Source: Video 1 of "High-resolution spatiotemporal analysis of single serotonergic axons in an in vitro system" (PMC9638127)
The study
The authors grow neurons dissociated from the midbrain, at the level of the rostral raphe nuclei, of newborn C57BL/6 mice, and examine single axons by confocal microscopy of fixed cultures, live imaging and super-resolution microscopy.

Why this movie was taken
Fixed cells cannot show dynamics, so live, untreated cultures were filmed at 37°C and 5% CO2. This is a neuronal monolayer without a glial feeder layer, 5 days in vitro. Imaging is label-free holotomography: grey levels reflect refractive index, not a fluorescent marker, so the axons filmed are not identified by transmitter and may not be serotonergic. It is a single panel, a projection of z-stacks of about 95 sections taken about every 7 s. The printed clock runs from 0 to 1225 s; scale bar 10 µm. The paper's matching figure follows two growth cones (axon tips), but they are not numbered in the movie. The bright mass at upper right is not identified in the paper.

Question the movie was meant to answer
How do growth cones and their protrusions behave over time, and how do they interact with nearby neurites and other surfaces?

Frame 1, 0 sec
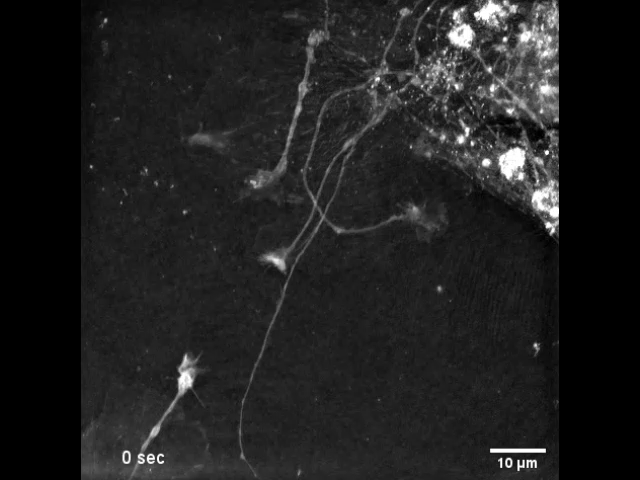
Young midbrain neurons are wiring themselves here, each neurite led by a growth cone that explores and steers. The surface is not uniformly bare: several neurites lie over a very thin, faintly fibrous sheet spread from the dense mass, probably a flattened non-neuronal cell, whose outer corner shows as a hazy wedge beyond the varicose neurite. From other work, actin polymerises at the growth cone's edge while myosin contraction helps drive the actin network rearward; adhesion slows that flow like an engaged clutch and lets the edge protrude, and microtubules entering from the centre favour a chosen direction (PMC6225807). Because contrast is refractive index, roughly dry-mass density, thick organelle-rich centres stand out and thin lamellipodia are faint; neither actin nor transmitter type is reported.

At the start, the growth cones are in different states. The one on the curved neurite facing the dense mass is spread, with a thin veil ahead of a denser centre and short spikes, so it is probably well adhered. The one near the crossing neurites is compact, and another, entering from the opposite side, is dense and bristles with filopodia. A thicker, varicose neurite ends in a bent, irregular tip. Several neurites run together or cross, so contact is already available as a cue, while one long thin axon continues out of view. The mass holds granular, very dense bodies, possibly clustered somata or debris. A single frame cannot show which tips are advancing; the film will test how they explore and respond to contact.

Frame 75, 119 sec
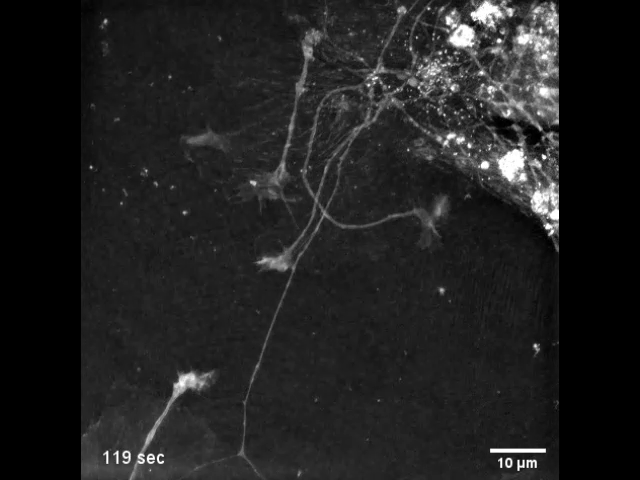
The growth cones are remodelling within tens of seconds, faster than they travel, as expected if actin-driven protrusion repeatedly outruns adhesion and collapses back. The one facing the dense mass alternates between a thin, spread veil and a dense curved ridge, probably its lamellipodium lifting and folding, and ends split into two lobes. Its leading margin hardly advances. The neck behind it moves out by roughly 2 µm, but the neurite's bend opens at the same time and the path along the shaft grows by less than about 1 µm, so the neurite is mostly taking up slack rather than building new axon.

The opposing cone throws long filopodia sideways, withdraws them, then swings its tip without clear net advance. The varicose neurite's bent tip proves to be an active growth cone: it flattens and sends a filopodium toward the crossing neurites.

The long thin axon acquires a visible side process at its lower node, and its curve straightens into angular segments. That suggests tension, but whether this process is a new branch or another cell's process touching it is unclear.

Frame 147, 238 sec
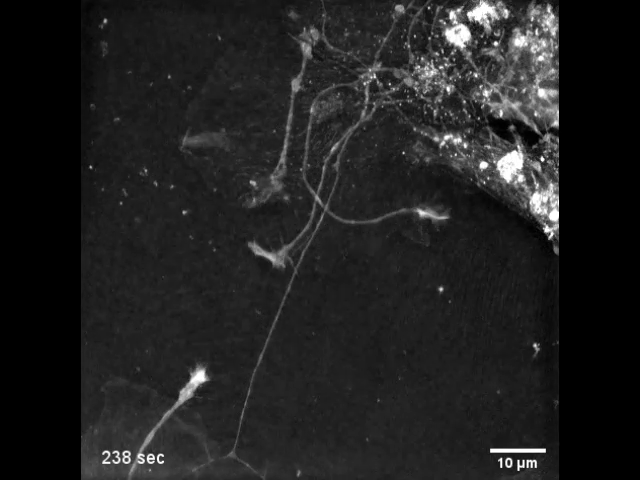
The growth cones keep sampling without committing: protrusions form and are reabsorbed within tens of seconds, while shafts barely lengthen. The cone beside the long axon cycles from a compact body with a thin veil to a fan, then filopodia, and finally a dense arm pointing away from that axon. Fine processes still bridge the gap, so contact here has produced neither visible tracking along the axon nor full collapse.

The cone facing the mass merges its two lobes, so they were not a lasting branch, then narrows to a dense spike with a faint veil beside it. The opposing cone swings into line with its shaft, and the varicose neurite withdraws its filopodium.

The long axon's node shifts nearly 2 µm sideways and the kink above it straightens, strengthening the case for tension. The node's side process now appears to meet the edge of a very thin sheet, probably a flat cell's lamella, which may be pulling on it.

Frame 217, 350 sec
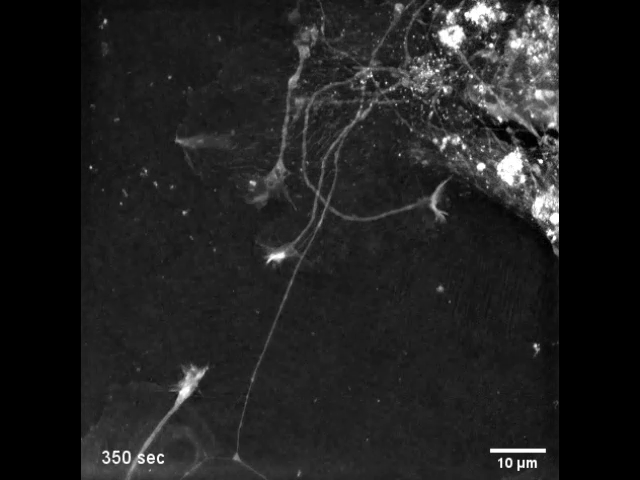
The growth cones still rebuild faster than they travel, but they now meet more surfaces. A growth cone that was only a hazy patch behind the curved neurite advances roughly 3–5 µm with a straight process trailing back toward the mass, crosses that neurite and reaches the varicose shaft. Crossing without collapse suggests that the curved neurite is no barrier, although this projection cannot show whether the membranes touch.

The cone facing the mass spreads and condenses repeatedly, ending as a crosswise crescent with one arm nearly at the mass's edge. The path along its shaft gains only about 1–1.5 µm, so consolidation behind the cone is slow and the straightening bend again supplies part of its approach. The cone beside the long axon withdraws its outward arm and settles back beside that axon, with fine processes bridging the gap, probably because adhesion failed under actomyosin pull. The varicose neurite's cone narrows but sends a long filopodium toward the crossing neurites.

The thin sheet beneath the neurites is itself active: its outer corner throws up ruffles that fold back, so the neurites' substrate is a living, moving surface.

The long axon's node shifts about 1 µm away from the other thin sheet, beside the opposing cone, which weakens my suggestion that this sheet is pulling it.

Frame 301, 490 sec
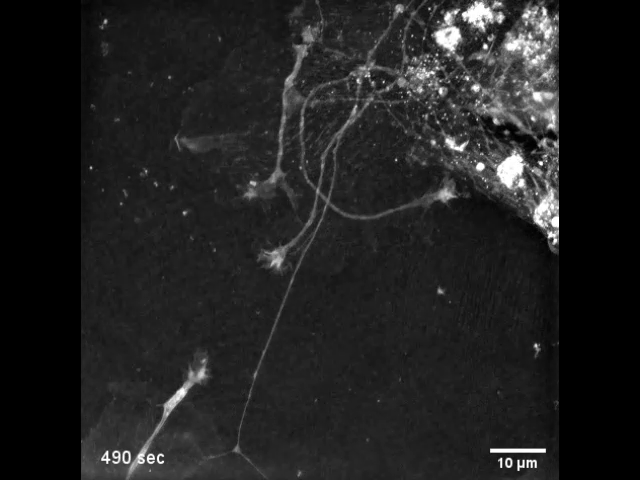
The growth cone facing the mass now reaches its edge while still cycling between spreading and condensing. It flattens into a faint veil, raises a dense spike, then gathers into a compact, spiky cone whose fine tips overlap the mass. The path along its shaft gains less than about 1 µm, so the straightening neurite and the cone's own reach bring it into contact more than new axon does. It shows no lasting collapse, so the contact is tolerated so far.

The opposing cone reorganises most. It condenses, throws a fan forward, then ends as a small cone joined by a narrow neck to a dense swelling left in the shaft. Probably the new front outran its organelle-rich centre.

The varicose neurite's filopodium reaches the crossing neurites and stays on or close to them for about a minute and a half, yet its cone neither follows nor collapses. The hazy cone that crossed the curved neurite has stalled at the varicose shaft, spreading a small veil against it, perhaps from stronger adhesion. The cone beside the long axon fans outward with little net travel.

The long axon's node moves about 1.4 µm back along its shaft and its side process straightens, consistent with tension along the axon.

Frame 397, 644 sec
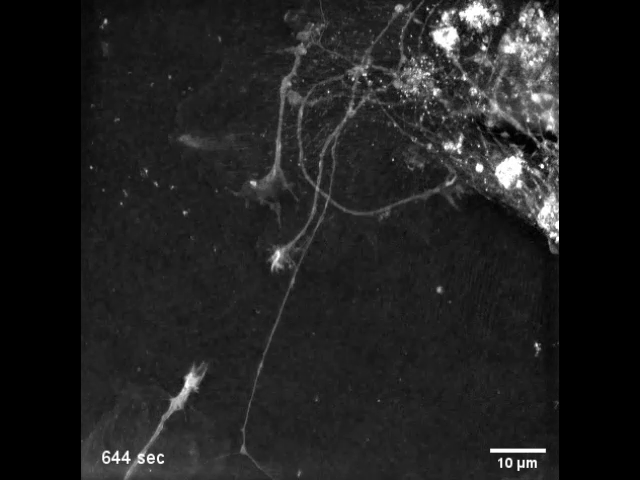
The growth cone touching the mass is remaking itself along its edge. It throws out stiff spikes, one long filopodium reaching the mass, then flattens and loses its dense centre. It ends as a tapered shaft with a small hooked tip and fine processes spread along the border. The path along its shaft has gained about 2–3 µm, its first clear lengthening, so contact has reshaped the cone without making it retreat, probably through local adhesion.

The opposing cone barely advances, but its neck thickens and the densest material shifts from the rear swelling into the front. This supports the idea that its organelle-rich centre lagged and is catching up.

The varicose neurite's filopodium pulls back from the crossing neurites, reaches toward them again, then shortens as its cone broadens elsewhere: sampling without capture. The hazy cone rounds up beside the varicose shaft, its veil shrinks to a thin link and its process bows, suggesting lost traction and weakening my strong-adhesion idea.

The long axon's node moves about 1.2 µm away as its side process fades, consistent with that process having pulled on it. The cone beside this axon keeps cycling in place.

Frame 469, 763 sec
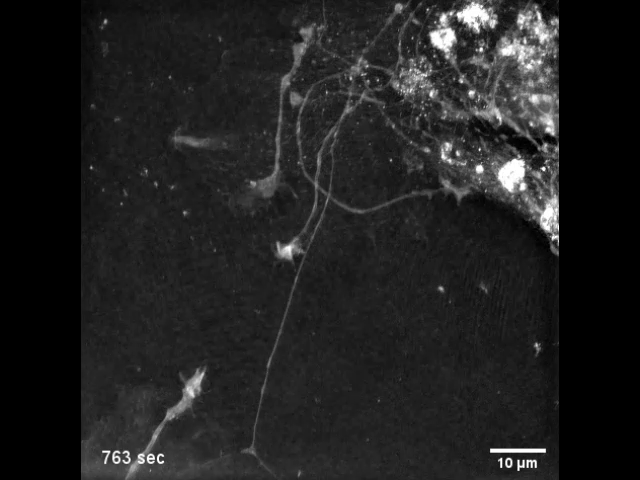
Exploration now costs some cones ground: protrusion continues, but little of it is consolidated. The cone touching the mass stays engaged with its edge, extending along the border, forking, flattening into a veil, raising dense spikes and ending as a compact star. Its shaft no longer lengthens clearly, so contact is still tolerated but advance has stalled.

The hazy cone loses its hold on the varicose shaft. Its veil is gone, the thin link breaks, and it condenses into a small dense bulb with a clear gap to the shaft, so this contact ends in collapse and detachment.

The cone beside the long axon fans across that axon, gathers into a dense ridge, then draws back about 2 µm, probably because contractile pull exceeded adhesion; beaded material left between the two shafts keeps a bridge. The varicose neurite's cone shrinks and loses its longest filopodium. The opposing cone bursts into filopodia and reabsorbs them; its narrow neck has filled, but its tip slips back slightly, so catching up by the dense centre has not driven advance.

Late in the interval, the long axon straightens and its node shifts about 1 µm from the thin sheet, while its side process is visible again. Its earlier fading therefore need not have meant released tension; net pull along the axon fits better.

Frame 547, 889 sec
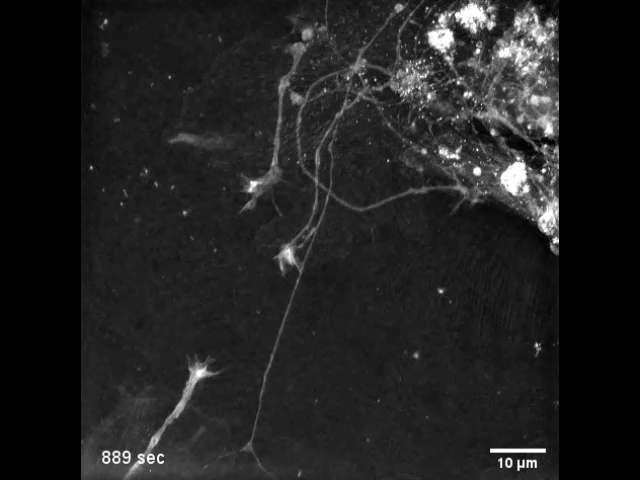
The growth cone on the mass regains ground: its shaft lengthens by roughly 2–4 µm along the border after the stall. The cone swings dense ridges across the edge, turns one parallel to it, then flattens into a veil and ends spiky, its finest tips overlapping the mass. Turning along the border before this gain suggests that adhesion there gives actin flow something to pull against, with microtubules probably stabilising the new segment.

The opposing cone's broad body narrows into an even shaft while its dense front bursts into a crown of filopodia. The tip gains only about 1 µm, so the material that caught up is probably being consolidated as axon rather than driving travel.

The varicose neurite's cone recovers, fanning thinly sideways before condensing into two dense, spiky lobes farther out. The cone beside the long axon withdraws an outward arm, then extends one to that axon, while the beaded material between their shafts draws out into strands: renewed contact without tracking. The hazy cone stays a compact bulb clear of the varicose shaft and does not spread again, and the long axon's node barely moves.

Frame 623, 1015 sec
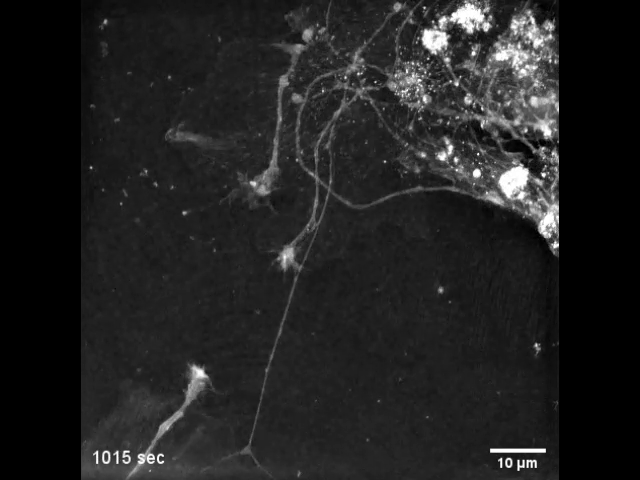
The growth cone on the mass now makes its longest run so far: over about two minutes its shaft lengthens by roughly 4 µm, hugging the border in a smooth curve. The cone alternates between a flat veil, a dense ridge and outward spikes, then finishes as a tapered tip that blends into the edge. Spikes into open space are lost while growth follows the border, so the mass now looks like a preferred track, probably because adhesion there lets microtubules consolidate the shaft.

The cone beside the long axon condenses into a blade, lays an arm several micrometres along that axon, then withdraws it within about 30 s and ends as a spiky star. This is brief tracking, but the hold fails.

The varicose neurite's cone spreads many filopodia outward, none of which visibly anchors, while its dense centre slips back about 2 µm. The opposing cone loses and regrows its crown without advancing. Its body widens again behind the tip, so I was too quick to call that stretch consolidated axon.

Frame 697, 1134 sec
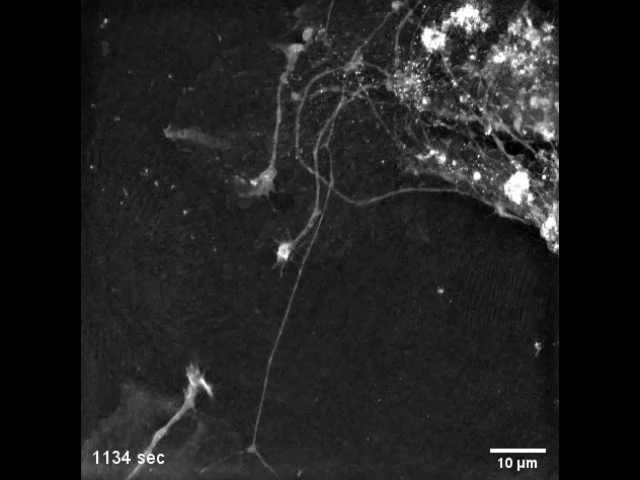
The growth cone on the mass still explores both open space and the border, but only growth along the border lasts. After its long run the cone flattens against the edge and bristles. It then throws a stiff spike about 3 µm outward and reabsorbs it within about 20 s, ending as a small spiky knot with a dense arm some 5–6 µm farther along the border. Selection therefore seems to act on which protrusions are kept, probably through adhesion, though this arm is too new to call axon.

The cone beside the long axon stretches forward parallel to it, opens a veil, folds into a blade and then rounds up about 1 µm behind its start, consistent with contraction beating weak adhesion. The varicose neurite's cone withdraws its long outward filopodia, so none of them was captured, and then fans sideways.

The opposing cone splits its dense front into two arms, one angled backward, above a narrowed neck. The merging of lobes seen earlier in the cone facing the mass warns against calling this a branch.

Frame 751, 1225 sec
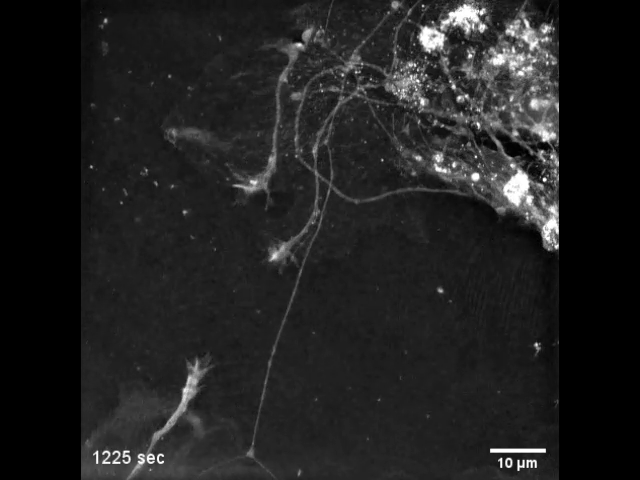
The growth cones end the film still rebuilding rather than committed. The cone on the mass withdraws most of its dense arm within about 15 s, then sends a second one along the same border to about the same reach, 5–6 µm, by roughly half a minute after the first. This too thins away, and the cone flattens into a veil and rounds into a small knob near where its shaft ended before. Border contact therefore repeatedly attracts an arm but did not secure it, so my claim that only growth there lasts needs softening: adhesion favours it, but consolidation is intermittent.

The opposing cone merges its two arms into one blade in line with the shaft, so the split was no branch. It then frays into a crown, gaining about 1 µm as its neck fills. The cone beside the long axon advances about 1 µm, tip pointing away, while filopodia still reach toward the axon. The varicose neurite's cone folds its fan into a dense outward spike, and the detached hazy cone remains a small bulb.

Inside the mass, a string of dense granules that has bent and uncurled through the film curls into a hook once more and partly loosens, suggesting that it contains living, motile cell material, not just debris.

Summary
Young midbrain neurons extend neurites by a cycle that other work attributes to actin protrusion, adhesion to resist actin's rearward flow, and microtubule consolidation; none of these molecules is visible here. Throughout 0–1225 s, growth cones swapped veils, dense ridges and filopodia within tens of seconds, mostly without travelling. The cone facing the mass was the exception. It stood short of the mass at 0 s, nearly touched it at 350 s, reached its edge by about 490 s, stalled around 763 s, then ran along the border by 1015 s. Its centre ended about 15 µm away in a straight line. Measured from a bead on the neurite, its shaft lengthened by about 12 µm, but only 1–2 µm of that came before 490 s, when the opening bend mostly carried it toward the mass; between 763 and 1015 s it grew at nearly 2 µm/min. From 1015 to 1225 s it gained little. The opposing cone and the one beside the long axon finished near where they began, and the varicose neurite's cone gained at most a few micrometres. A hazy cone crossed the curved neurite by 350 s, spread against the varicose shaft, then rounded up and came off it by about 763 s. Advance therefore seemed to depend on which protrusions were kept, not on how many formed.

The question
Partly answered. The movie clearly shows that protrusions are rapid, reversible and poorly coupled to advance: the opposing cone is remodelled at 0, 350, 644, 1015 and 1225 s with about 1 µm of net travel or less. Outcomes of contact differ. The cone on the mass tolerates the edge (644 s) and then follows it (1015 s). The cone beside the long axon touches that axon repeatedly but tracks it only briefly (around 990 s). The varicose neurite's filopodium stays at the crossing neurites for about a minute and a half before 490 s without capture. The hazy cone crosses one neurite, but at the next it loses its veil, detaches and stays a compact bulb to 1225 s, the one lasting collapse after contact. The projection cannot prove membrane contact, few cones were filmed, adhesion and force were not measured, and none is known to be serotonergic.

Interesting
First, the neurites' surface is itself moving. Most lie over a very thin, fibrous sheet, probably a flat non-neuronal cell. Its outer corner ruffles and creeps about 3–4 µm outward, while the neurite hub and the granules beside it shift about 5 µm the same way; dense bodies along the mass's lower border shift 3–6 µm in a different direction. Substrate specks stay put, so stage drift is excluded. Crawling or spreading cells may be carrying neurites and opening the curved neurite's bend, so part of what looks like axon growth could be towing; axons are known to take up slack (PMC6275320). I am confident of the movement, not its cause; label glia and nuclei, then inhibit myosin.

Second, the long axon's node moves nearly 2 µm toward the other thin sheet by 238 s, then about 3 µm back between 350 and 1225 s, as the axon straightens and three processes meet there. It may be a tension-balanced junction, either a branch or another cell's contact. Moderately sure of tension; cut one arm by laser and measure recoil, with a membrane label to settle identity.

Third, in the opposing cone, dense material lags behind the front (490 s), then catches up (644 s) without driving advance. Organelle arrival may be insufficient for growth. This is tentative; image mitochondria, microtubules and actin together.

